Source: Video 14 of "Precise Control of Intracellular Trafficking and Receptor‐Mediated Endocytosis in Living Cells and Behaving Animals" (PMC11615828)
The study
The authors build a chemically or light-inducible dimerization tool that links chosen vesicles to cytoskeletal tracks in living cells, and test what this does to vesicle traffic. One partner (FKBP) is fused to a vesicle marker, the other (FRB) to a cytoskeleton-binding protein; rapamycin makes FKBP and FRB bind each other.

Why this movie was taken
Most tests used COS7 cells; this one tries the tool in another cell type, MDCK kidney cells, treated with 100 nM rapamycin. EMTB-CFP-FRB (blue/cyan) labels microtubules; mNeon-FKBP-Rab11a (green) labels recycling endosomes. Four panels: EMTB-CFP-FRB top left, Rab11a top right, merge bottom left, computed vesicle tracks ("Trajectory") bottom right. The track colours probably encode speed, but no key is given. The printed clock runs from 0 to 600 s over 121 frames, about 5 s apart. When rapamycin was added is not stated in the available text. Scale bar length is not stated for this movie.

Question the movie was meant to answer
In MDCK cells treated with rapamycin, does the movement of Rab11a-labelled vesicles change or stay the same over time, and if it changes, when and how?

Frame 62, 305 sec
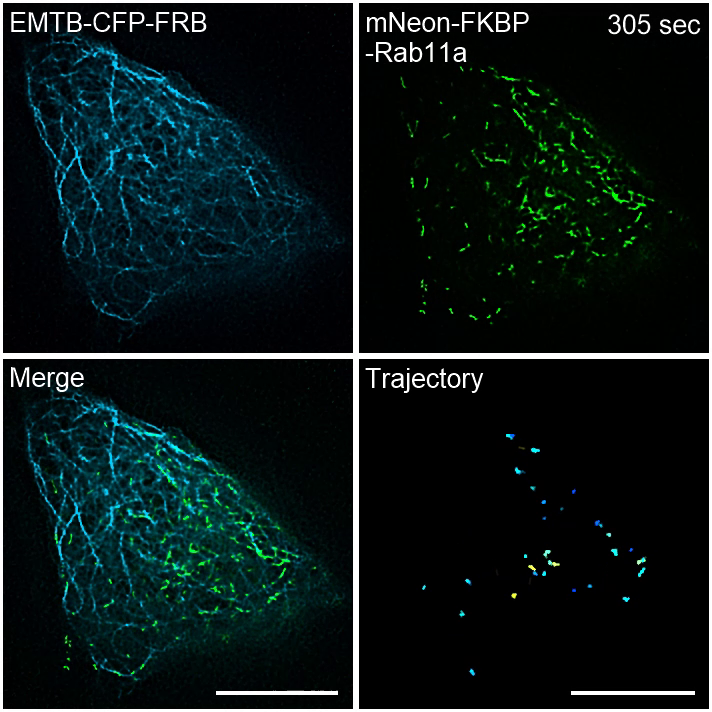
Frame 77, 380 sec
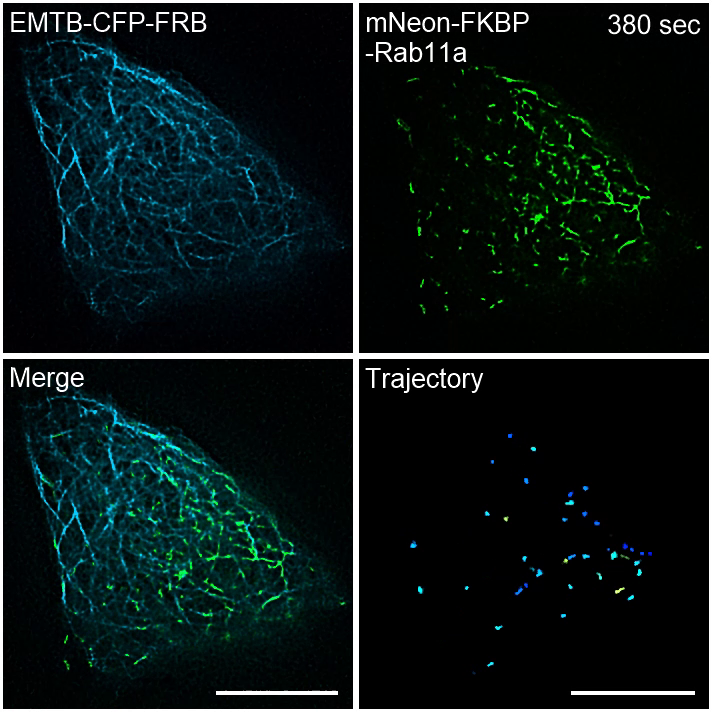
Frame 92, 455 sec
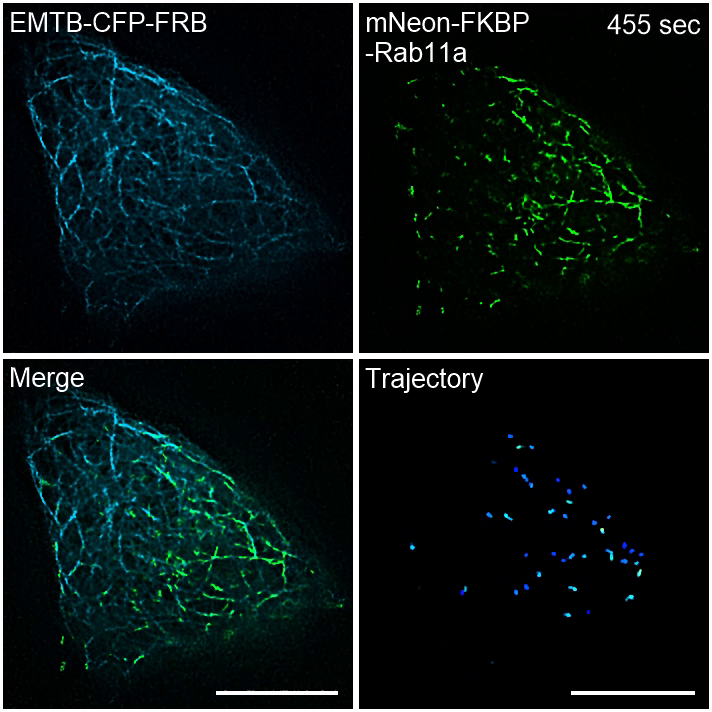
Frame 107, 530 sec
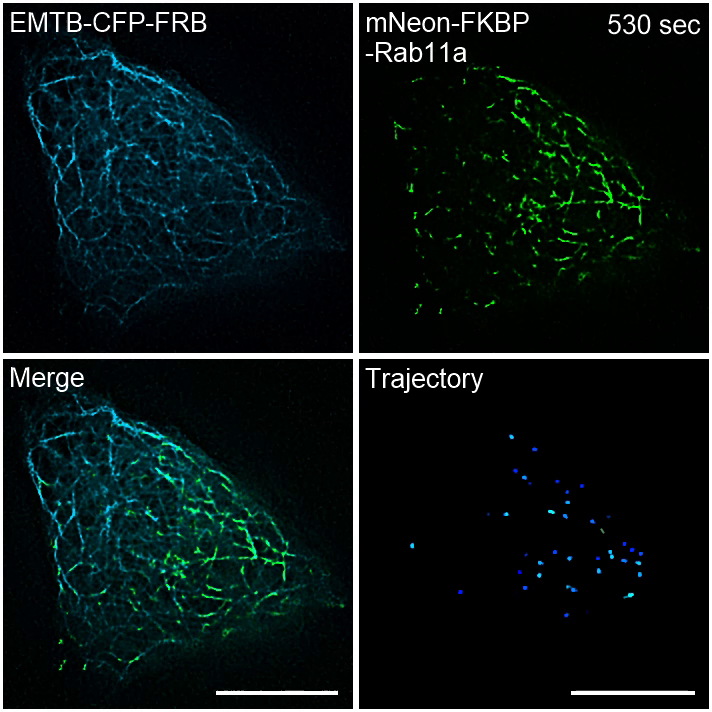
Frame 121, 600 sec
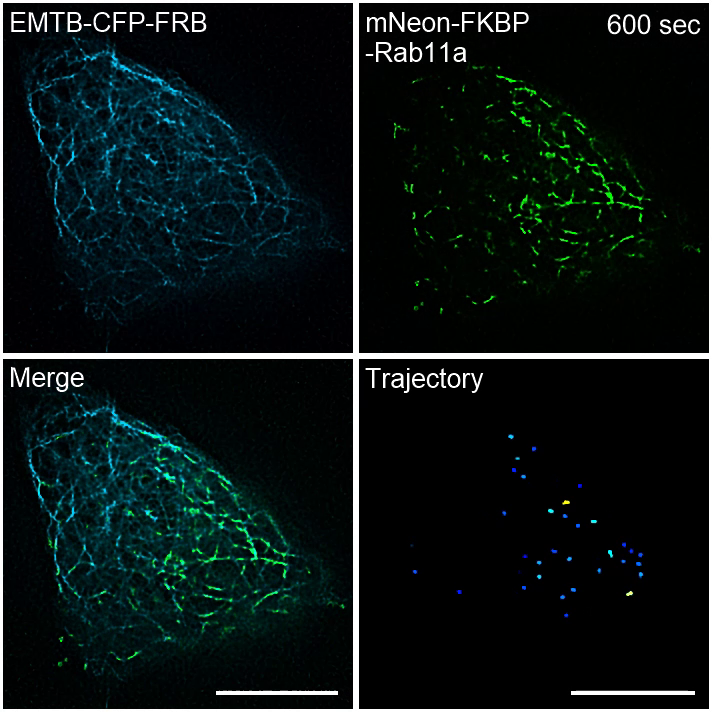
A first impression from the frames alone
Separate Rab11a pieces become a persistent branched network laid along a few microtubules. Seen: short Rab11a tubules that turned over within 10-15 s before the drug become limbs that meet at angled junctions. The straight limb fills in from pieces already lying on its line (about frames 73-90) and then lasts to the end with small gaps. Inference: distributed FKBP-FRB bonds zip membrane along the lattice instead of pinning vesicles at points. Neighbouring carriers may then join end to end or fuse, and membrane at junctions may bridge crossing microtubules. If so, the tool changes endosome shape and connectivity as well as motility, and cargo sorting might be affected.

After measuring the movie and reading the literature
Tethered recycling endosomes line up along microtubules
In the one kidney cell filmed, wandering Rab11a tubules came to coincide with microtubules after the tethering drug and stayed there, forming three long beaded lines that look connected, but whether their membranes joined was not tested.

What could not be tested comes first. There is one MDCK cell, with no vehicle or untagged Rab11a control in MDCK, no test of membrane continuity, and no single tubule followed onto its track. Cause and fusion are therefore inference.

Rab11a marks recycling endosomes, here short curved tubules that wander. The movie prints rapamycin at 150 s. The first reader saw pieces become a lasting branched network and suggested tethers zip membrane along microtubules, perhaps fusing neighbours.

The lasting lines are real. Three of three limbs end fuller than 95% of random copies of their paths, and two of three exceed every copy, though the limbs were picked after the fact. Two are mostly in place by frames 50-60, earlier than stated; the horizontal one fills by about frame 90. Across the cell, the part of Rab11a skeleton lying on a microtubule climbs from 0.22 to 0.75 against a flat null near 0.18, and the pattern becomes persistent.

The network claim is weaker. Junctions show no lasting rise and piece length grows only about 20%. The horizontal strip keeps 3% of total signal while its line forms, and fixed gaps remain. This suggests nearby tubules settling in rows. Other results point the other way: unbroken runs lengthen, the diagonal limb becomes nearly continuous, the largest component grows for a time, and two limbs gain signal. Spreading or joining is thus not excluded.

Who moves to whom is open. The microtubule label concentrates under tubules while falling elsewhere, and neither channel leads. Bleed-through was negligible before the drug, but the coupling is larger afterwards. A faint Rab11a layer also coats microtubules, too dim to make the limbs.

In COS7 cells, 2 of 8 rapamycin panels, Rab11 and Rab5b, change shape. None of three controls shows filaments, although one drifts in length. 

The paper reports halting and plots speed for this experiment. Its Fig S17c shows, without comment, Rab11a coinciding with microtubules after rapamycin in COS7. The nearest outside work shows motor-free membrane spreading on microtubules in vitro; added ER-microtubule links also align the two. What is left as new is the timing and layout of this alignment in one cell: an expected result of tethering tubular carriers, and a caution that the tool may alter endosome layout as well as speed.

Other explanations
1. Membrane spreading along the lattice, with or without fusion: about 25%. For: longer runs, a nearly continuous diagonal limb, about 20% lengthening, tailed Rab11 vesicles and a star-shaped Rab5b endosome in COS7, and in vitro spreading in PMC7090928. Against: fixed gaps, no junction gain, constant horizontal share.

2. Soluble FKBP-Rab11a coating microtubules: about 5% as main source of the limbs. For: dim green on/off-microtubule ratio far from objects rises 1.00 to 1.44. Against: that is about 2 grey levels, while limb profiles are mostly 100-240. It may explain much of the Rab5b lines, where diffuse signal falls as lines appear (inference).

3. Microtubules or EMTB-FRB gather at the tubules: contributing, about 50% that it is real. Cyan on green objects rises 52.5 to 75 while off-object cyan falls 50 to 26. Pixels cannot separate bundling from EMTB recruitment. If large, it inflates the on-microtubule fraction.

4. Artefacts: about 10% as main cause. Bleed-through: pre-drug detrended slope 0.009, but post-drug it is 0.10; real co-movement would give this, yet some bleed-through is not fully excluded if display scaling changed. Bleaching: green falls about 20%, but equal-area thresholding still shows fewer pieces. No repeated frames. Focus was not measured independently.

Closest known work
PMC11615828 (source, opened, passages and figures): same tool; halting on microtubules, cytosolic FKBP coating microtubules, transferrin retention. New here: time course and layout of alignment in one MDCK cell.
PMC7090928 (opened, passages) is the nearest outside paper: in vitro, vesicles with a microtubule-binding membrane protein spread and slide along shafts without motors and form tubular networks. Same: motor-free adhesion lays membrane on the lattice. Differs: giant vesicles, real tube extension, no Rab11a or dimerizer. Left as new: an acute in-cell example with Rab11a tubules, without proof of spreading.
PMC6019657 (opened, passages): overexpressed Sec61beta bundles ER with microtubules in COS-7 and rearranges both. Differs: ER, constitutive.
PMC5179261 and PMC9081326 (abstracts only): spastin loss lengthens endosomal tubules; KIF13A shapes recycling endosomes. Different cause.

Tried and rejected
Junction count as evidence of a network: no lasting rise. Bleed-through as sole source of overlap: pre-drug slope 0.009 speaks against it, post-drug 0.10 leaves a doubt. Bleaching as sole cause of fewer pieces: equal-area threshold still gives about 130-139 to about 120. Green or cyan leading: apparent asymmetry vanished when matched time pairs were compared. Elongation as a general effect of the tool: not clear in 6 of 8 COS7 panels. Soluble pool as limb source: too dim. Eight literature searches found no paper on acute Rab11a-microtubule tethering changing tubule layout; the index is limited.

